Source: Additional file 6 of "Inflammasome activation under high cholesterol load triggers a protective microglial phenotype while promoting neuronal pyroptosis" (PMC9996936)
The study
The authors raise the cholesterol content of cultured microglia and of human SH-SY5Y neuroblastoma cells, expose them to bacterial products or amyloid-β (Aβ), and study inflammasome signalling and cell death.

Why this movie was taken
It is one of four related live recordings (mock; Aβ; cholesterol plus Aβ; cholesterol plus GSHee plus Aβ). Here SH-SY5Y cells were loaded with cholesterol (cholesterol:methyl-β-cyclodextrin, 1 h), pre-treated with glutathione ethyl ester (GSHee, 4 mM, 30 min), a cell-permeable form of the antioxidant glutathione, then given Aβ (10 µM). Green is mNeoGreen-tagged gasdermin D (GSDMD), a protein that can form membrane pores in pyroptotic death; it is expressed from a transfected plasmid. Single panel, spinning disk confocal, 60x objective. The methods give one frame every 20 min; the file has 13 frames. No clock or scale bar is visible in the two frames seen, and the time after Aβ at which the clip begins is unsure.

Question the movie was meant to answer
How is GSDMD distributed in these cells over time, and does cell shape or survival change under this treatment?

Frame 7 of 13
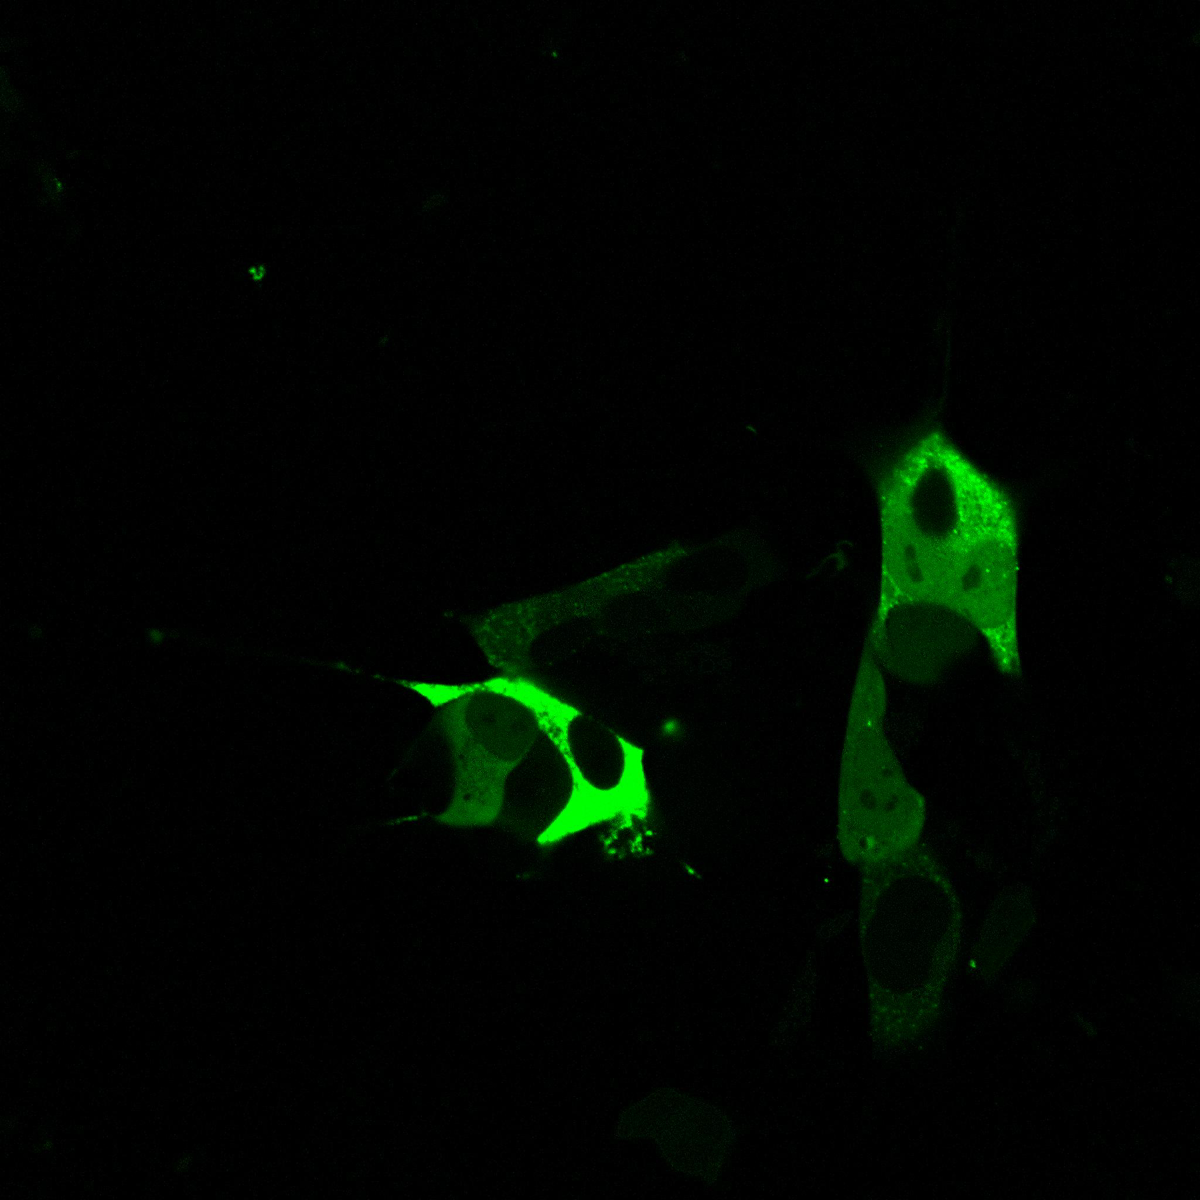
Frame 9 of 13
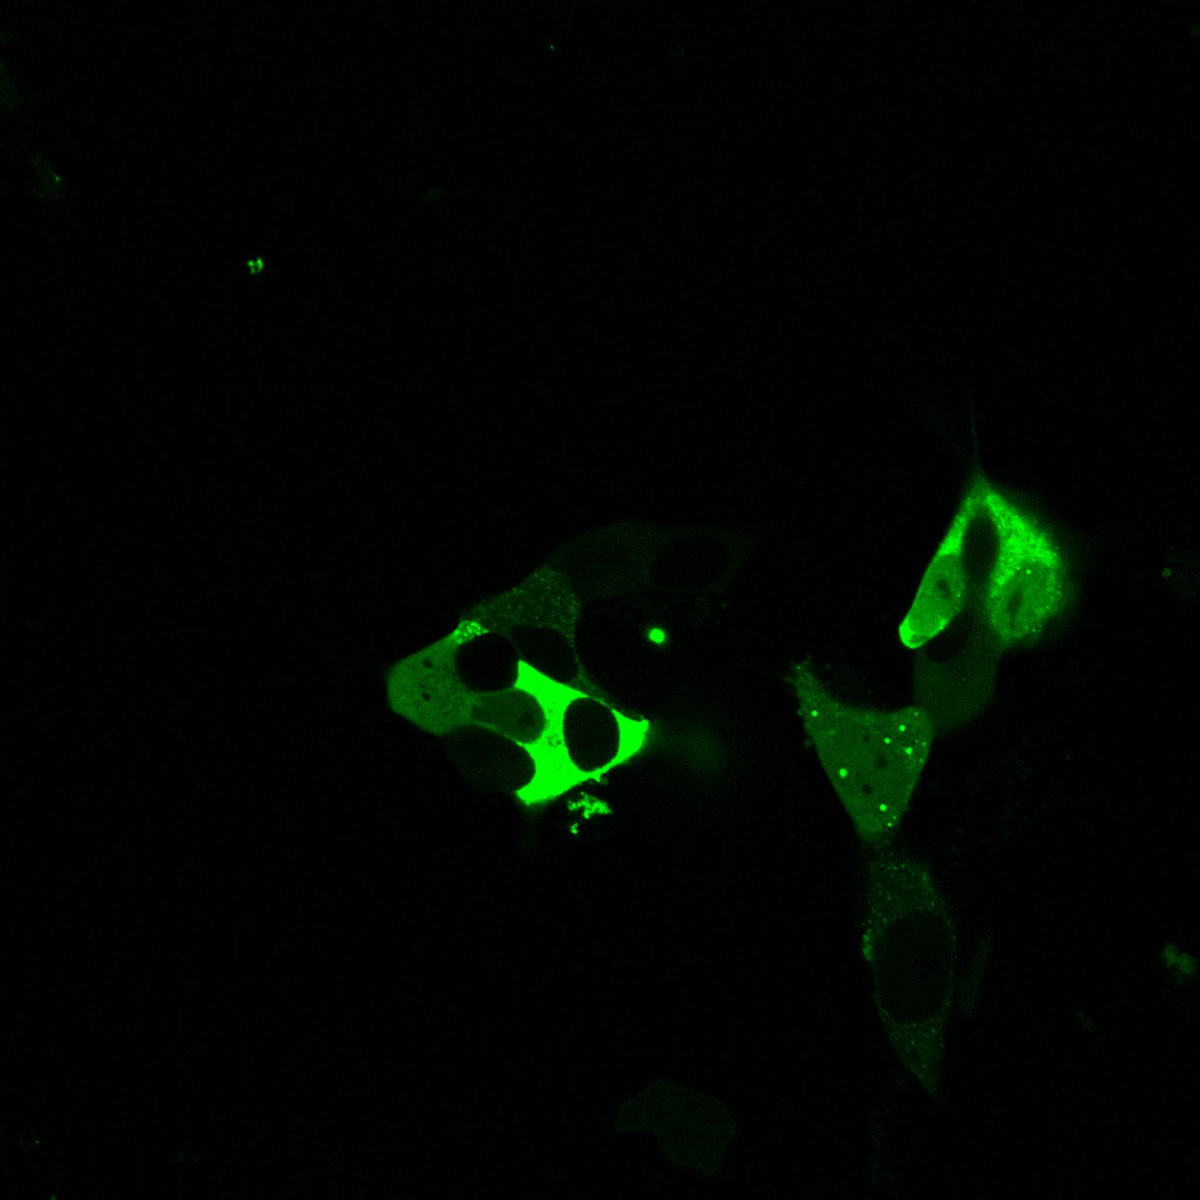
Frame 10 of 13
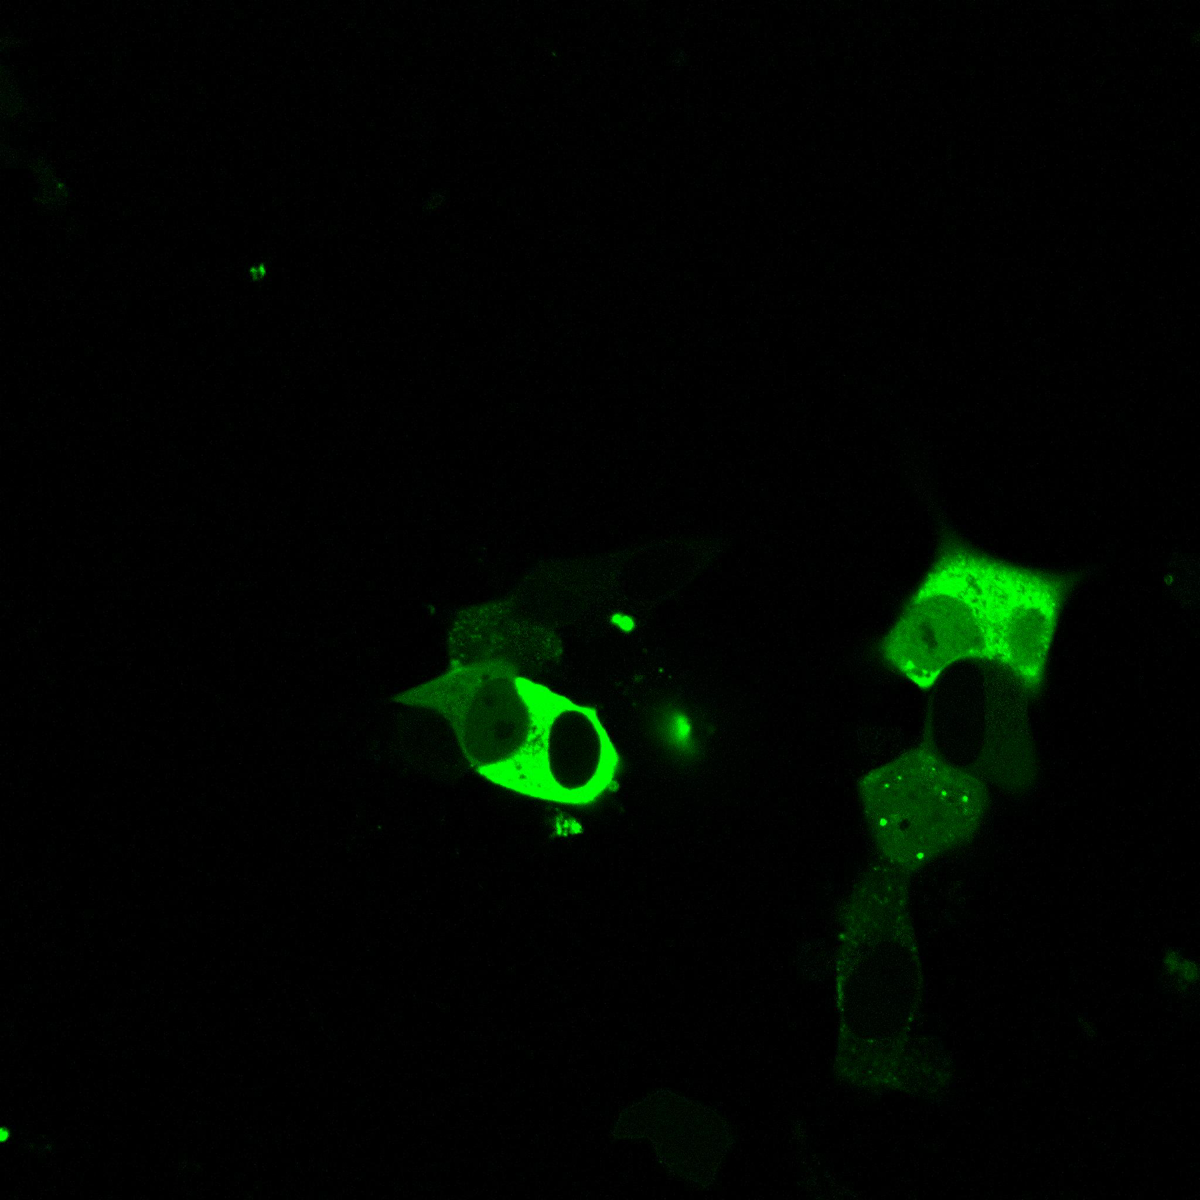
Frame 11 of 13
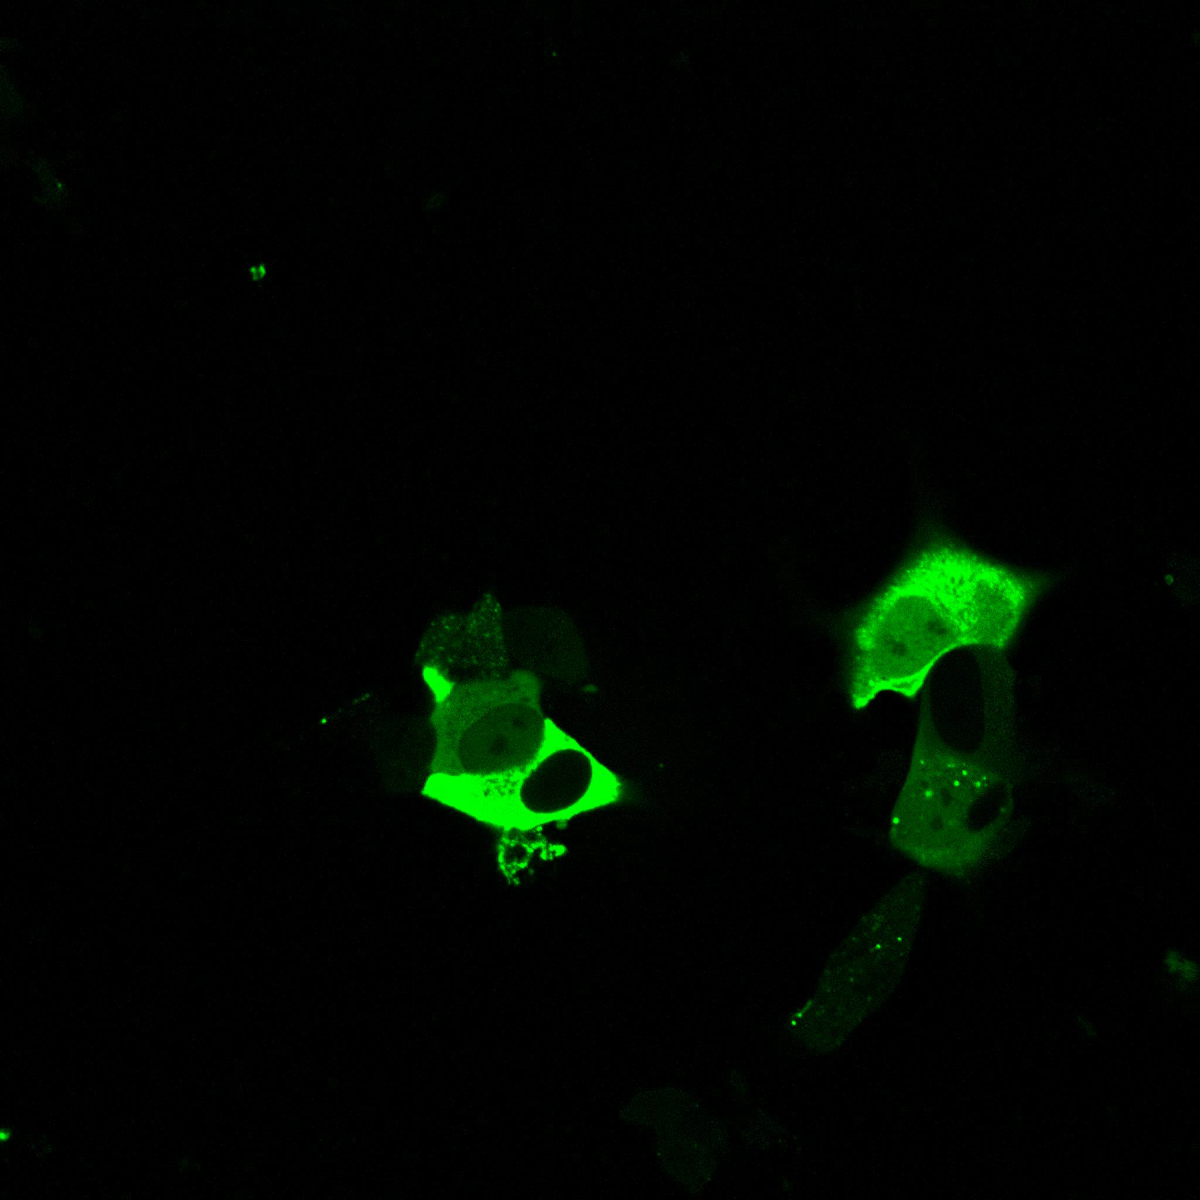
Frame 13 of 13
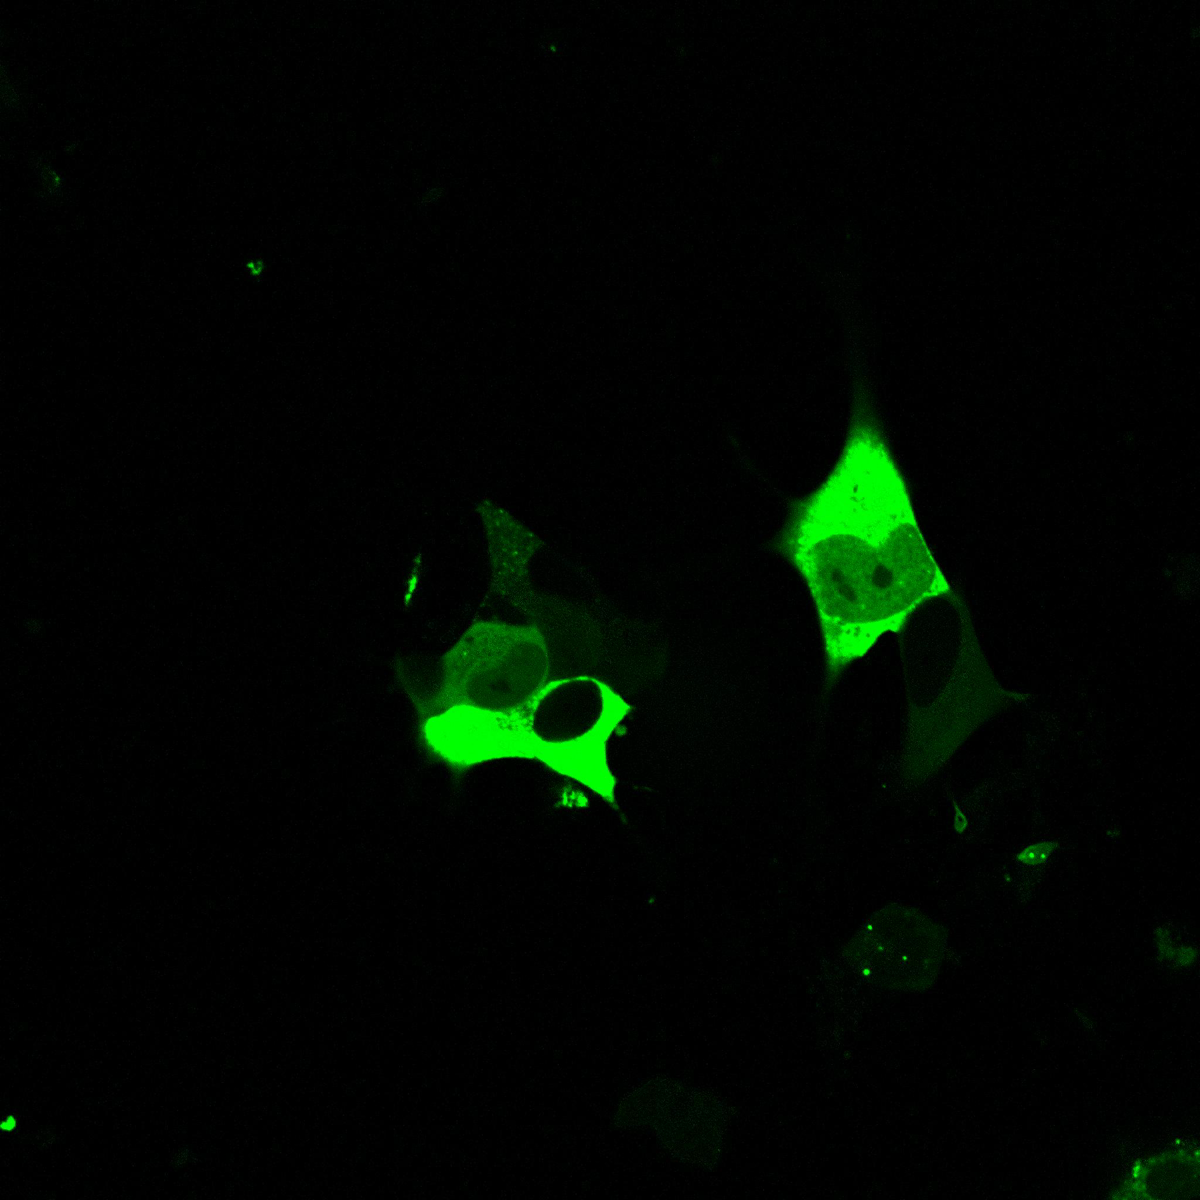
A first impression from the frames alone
A cell with long-standing GSDMD foci disappears in one 20 min interval, with no rim or ballooning recorded. Seen: the cell is spread, contractile and evenly filled with GSDMD at frames 9-11, then absent at frame 12, with small GSDMD-positive pieces near its former edge. Its neighbour stays and keeps its dark nucleus. Established: GSDMD pores can lead to lysis within minutes, so such a death could fall between frames. Inference: the cell lysed, was torn off or broke up despite GSHee. It was not the strongest expresser, so expression level alone does not explain its loss. This is the clearest candidate failure of rescue in the field.

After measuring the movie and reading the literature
Vanishing cell: left the plane, or died unseen?
One spotted cell of a one-layer movie is almost wholly gone 20 minutes later, leaving bright pieces that keep its brightness and spots, so moving out of the imaged layer is somewhat likelier than bursting, but the film cannot settle whether it lived.

What cannot be tested comes first: there is no z-stack, no death dye and no frame after 13, so whether this one cell lived cannot be told. It is seen to return in 0 of 1 cases.

The disappearance itself is real. The focus-bearing cell is followed for eleven frames. At frame 11 it covers about 8,600 pixels at a median of 66 grey; at frame 12 its lower ground is almost background (0.91 against 0.5). Neighbour cytosol, a static dim cell, a streak and debris show that the field did not jump out of focus between those frames.

The pieces left behind speak against simple lysis. They keep a smooth interior (core medians 76-100) and contain foci on a diffuse level like the cell's. A burst cell should lose soluble GSDMD. But they hold only 10-12% of the cell's earlier in-plane signal, and the first is brighter than the cell was, as a condensed fragment would be. Foci alone do not identify the cell: those of another cell look alike.

The sister movies show that objects cross this plane within one interval. In Aβ alone, a spread nucleated cell appears where nothing was (1 to 2,740 pixels above threshold). In the same movie a cell shrinks to small pieces and a nucleated cell stands beyond it two frames later. I first read this as one cell returning; the new measurement does not prove it, because pieces beyond it exist while the first cell still shows its nucleus, and brightness differs. In cholesterol plus Aβ a rounded, drifting cell leaves the plane, and in mock a rounded body comes into focus.

Leaving the plane is therefore favoured, at about 52%, lowered from 65%. Detachment or tearing has about 23%, death with break-up about 20%, and other identities about 5%. Against fast death, 2 of 2 tracked cells that rounded or showed a rim and did not drift stay put for all 13 frames in cholesterol plus Aβ, and published pyroptotic macrophages stop, swell and leave corpses. Those are few cells and another cell type.

The paper does not mention the event. It says toxicity was abolished under GSHee, and its Fig. 6d row for this treatment seems to show another field. Fig. 6c allows some puncta under GSHee.

So the vanishing is confirmed, its cause is untested, and a failure of GSHee rescue should not be claimed from it. The single optical plane is enough to produce such a picture. No claim is made beyond this one cell.

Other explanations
(a) Detached or torn off, leaving sealed fragments, about 23%. For: pieces with tails, faint streaks by the old footprint, brightness above F's, and a rounded cell leaving the plane in one interval in cholesterol + Aβ. Against: F was spread at frame 11, while that control cell was already round and drifting. Absence of haze does not decide, since a drifting cell leaves none. (b) Died and broke up within 20 min, by pyroptosis or apoptosis, about 20%. For: the gap is long enough, the pieces could be apoptotic fragments, and F does not come back. Against simple lysis: pieces keep diffuse tag; F moved up to frame 11; 2 of 2 tracked rounded or rimmed cells that did not drift in cholesterol + Aβ stay for all 13 frames while fading (769 to 533 px, mean 173 to 74 for one), though the death of those cells began before the film; published pyroptotic macrophages stop, swell and leave corpses. (c) The pieces are thin processes of the brighter pair or of another cell, so F vanished without trace, about 3%; foci on an F-like level argue against it. (d) F became the lower-left cell with foci after losing tag, about 2%: foci peaks and sizes overlap, but a separate elongated cell already lay there at frame 11. (e) Whole-field defocus, splice or bleaching: excluded for frames 11-12.

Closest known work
Nearest opened: PMC5682879 (keyword passages), single-cell time-lapse of macrophage pyroptosis, where movement stops and swelling begins at permeabilisation and lysis follows. Same: how a GSDMD death looks in time. Differs: macrophages, with a death dye; here no swelling, stop or dye. PMC10611922 (keyword passages): soluble proteins leave, organelles stay in a corpse; here no corpse is seen and the pieces keep diffuse tag. PMC9996936 (source, opened): pyroptosis after cholesterol + Aβ, prevented by GSHee. PMC10889762 and PMC10587142 seen only as search listings. Left as new: only one unexplained disappearance under GSHee, with cause untested. Four searches gave no report of it.

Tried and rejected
Whole-field defocus, splice and bleaching: rejected for frames 11-12. Haze search for F: about 0.4 grey over background on its ground; near the group haze cannot be separated from the brightening pair, so inconclusive. Foci size and peak as a marker of F: failed, since the lower-left cell's foci are alike; only the diffuse level separates them. Identity by brightness in the Aβ case: did not prove one cell. Growth of the pieces from frame 12 to 13: weak, because sums depend on threshold and frame 13 may differ slightly in focus. The lower cell also loses its dark nucleus between frames 10 and 11, which could be a slice effect. Survival counts across whole fields were not made; cells overlap too much in one plane.

